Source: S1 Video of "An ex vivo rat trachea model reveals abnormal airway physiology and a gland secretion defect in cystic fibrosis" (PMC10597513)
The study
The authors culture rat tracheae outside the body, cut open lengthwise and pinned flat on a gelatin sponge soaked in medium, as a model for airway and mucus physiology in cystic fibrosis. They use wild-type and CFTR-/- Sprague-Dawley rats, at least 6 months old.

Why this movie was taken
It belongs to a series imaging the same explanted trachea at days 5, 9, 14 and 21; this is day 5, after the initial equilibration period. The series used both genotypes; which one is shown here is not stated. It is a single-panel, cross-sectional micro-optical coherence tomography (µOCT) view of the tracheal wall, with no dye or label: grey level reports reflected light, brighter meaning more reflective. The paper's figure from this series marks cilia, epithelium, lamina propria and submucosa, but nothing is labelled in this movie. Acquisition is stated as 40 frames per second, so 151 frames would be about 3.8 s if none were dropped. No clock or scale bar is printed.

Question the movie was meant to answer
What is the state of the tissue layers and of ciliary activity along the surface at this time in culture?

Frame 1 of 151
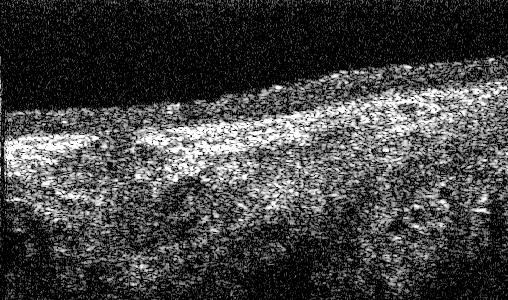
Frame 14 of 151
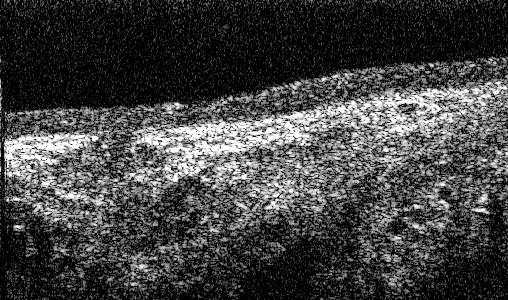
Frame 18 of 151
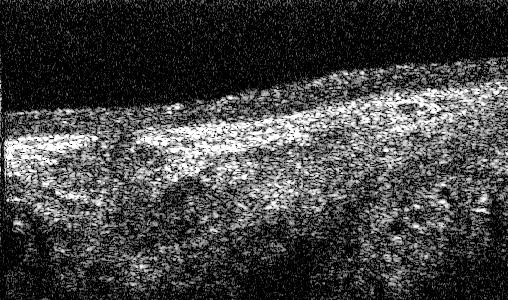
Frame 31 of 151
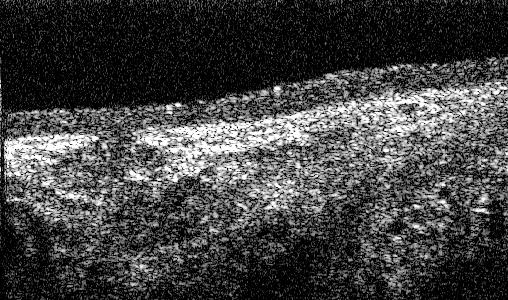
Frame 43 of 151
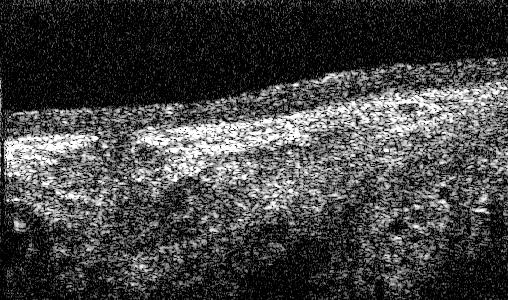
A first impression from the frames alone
A deep grain cluster pulses near 3.8 Hz with no circulation to drive it. Seen: the cluster repeatedly brightens, spreads and fades about every ten frames, clearly strong near frames 14, 31, 61, 106, 133 and 146, while the bright matrix beside it holds its pattern. The notes put the rhythm at a nominal 3.8 Hz, within the range of the surface tufts. Known: an explant has no blood flow, and speckle from static matrix should not keep time. Inference: beating cilia in a gland duct or duct mouth are the best candidate. If so, gland clearance could be read in the same section as surface clearance. Against it: the whole wall trembles slightly near 4.7 and 6.7 Hz, and a multiply scattered contribution from the beating surface above is possible.

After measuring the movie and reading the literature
Possible cilia beating inside a buried airway gland
In one movie of a rat windpipe kept alive in a dish for five days, a patch buried under the surface flickers about four times a second in a repeating pattern like the beating surface cilia, most likely because cilia still beat inside a gland duct, although no duct or cilia could be identified there directly.

Two things first. The site has no volume scan, cooling test or histology, so cilia and duct are unproven. And one test, phase alignment with the surface above, came out partly against a deep source.

Airway glands empty through ducts that cross the lamina propria. The first reader saw a deep patch pulsing near 3.8 Hz beside a break in that layer and proposed cilia in a duct. The patch is real: 1 strong patch in 1 day-5 movie. Power at 3.2-4.4 Hz marks surface tufts and this area, about 30 x 42 pixels, 50-93 pixels deep. The peak at 3.7-4.0 Hz, with a harmonic, survives registration, and wall shaking has other frequencies. It outranks all other deep boxes of 279 and every frame shuffle. Its texture is lost within five frames and returns at ten and twenty, like a surface tuft; matrix at that depth only decays. Total brightness varies by only 3%, and the lower part has no brightness peak in band, so "brightens and fades" overstates it.

The main rival is light that crossed beating cilia above. For it: the surface directly above is aligned with the patch beyond chance (0.79), as is one level between. Against it: two other intermediate levels are not aligned, intermediate band power is near background, and modulation in the patch is several times that below the strongest tuft. Known shadows are streaks. The phase test is also weak, positive at only 3 of 9 depths along a visible day-14 streak. I give this rival about 15%, and cilia in a lumen about 70%.

Replication is thin. Of five other movies, only day 21 has a candidate, a small 4 Hz spot beside a dark lumen, and a stronger spot there sits at a vibration frequency. Day 9 lumens are silent, day 14 has only streaks, and two movies shake too much.

The paper analysed surface beating, and glands as single frames; its coverage map shows this field with the patch uncoloured. No text or figure opened reports gland motion. It plots CBF near 8-10 Hz, unlike the 3-5 Hz here, so absolute rates are uncertain.

Ciliated ducts are described in human and mouse, not pig, and OCT has mapped beating through oviduct wall. What remains new is a candidate live recording in a rat gland duct. A volume scan, reversible cooling and acetylated-tubulin staining at one site would decide.

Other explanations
1. Multiple scattering or shadow from beating surface cilia, about 15%. For: the surface directly above is more phase-aligned with the patch than time shifts allow: x 125-153, y 98-108, coherence 0.79, p 0.00; x 136-148, y 106-114, 0.75, p 0.00; tissue at y 128 0.83, p 0.01. The largest coherence with any surface window (0.88, at x 58) slightly exceeds the 95% null maximum of 0.86. A small in-band blob at x 150-158, y 134-139 lies between surface and patch, coherence 0.78. Against: the link is broken at y 118 (0.38, p 1.0) and y 138 (0.35, p 0.34), and surface x 136-148 does not match the tissue below it (0.48, p 0.5). The test is weak: far-apart surface pairs reach 0.73 (95th percentile), and along a visible day-14 streak it is positive (p<0.05) at only 3 of 9 depths. Day-5 streak control: 5 of 9 depths. Visible shadows are streaks from the surface, and under the strongest tuft normalised modulation is 0.01-0.65 at y 120 and below, against 2.7-4.1 in the patch.

2. Luminal mucus or debris moved to and fro by unseen cilia nearby, about 9%; not excluded.

3. Whole-wall vibration, about 2%: wrong frequency, unchanged by registration, neighbours quiet.

4. Muscle or myoepithelial twitch or other cause, about 3%: neighbouring matrix is still; otherwise untested.

5. Chance speckle, under 1%.

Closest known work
Nearest: PMC4538602 (opened): OCT speckle spectra map cilia and beat frequency in the mouse oviduct lumen through the wall. Same physics; different organ, validated by staining, which is missing here.
PMC8794846 (opened): FOXJ1+ ciliated cells in human gland ducts; none in pig cuboidal ducts, though ciliated surface epithelium dips into duct mouths. Fixed tissue, no rat.
PMC3968161 (opened): describes ducts lined by multiciliated cells as typical of normal submucosal glands. Fixed mouse tissue.
PMC3553101 (opened): micro-OCT of airway with surface CBF and mucus extrusion from pig gland ducts; passages read do not report duct cilia.
PMC10597513 (source, opened): surface cilia only.
Not opened: PMC11444503, PMC9060506, PMC5596833.
Left as new: a candidate live, in-place recording of ciliary beating in a rat tracheal gland duct; I found none in print in 10 searches or fewer, limited to open titles and abstracts.

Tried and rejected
Phase coherence as a way to exclude surface scattering: indecisive and partly unfavourable; it also failed to give consistent positives along visible streaks. Mean brightness as the readout: weak, and absent in the lower part. Direction of travel: phase map too patchy to claim a metachronal wave. Deep 6.6-6.9 Hz peaks here and on days 9 and 21: set aside as possible vibration. Day-9 low-frequency patch at x 25, y 240: no narrow peak. S7 and S8 not opened: spatial renderings. S6 and S10 not opened: limit of five movies.

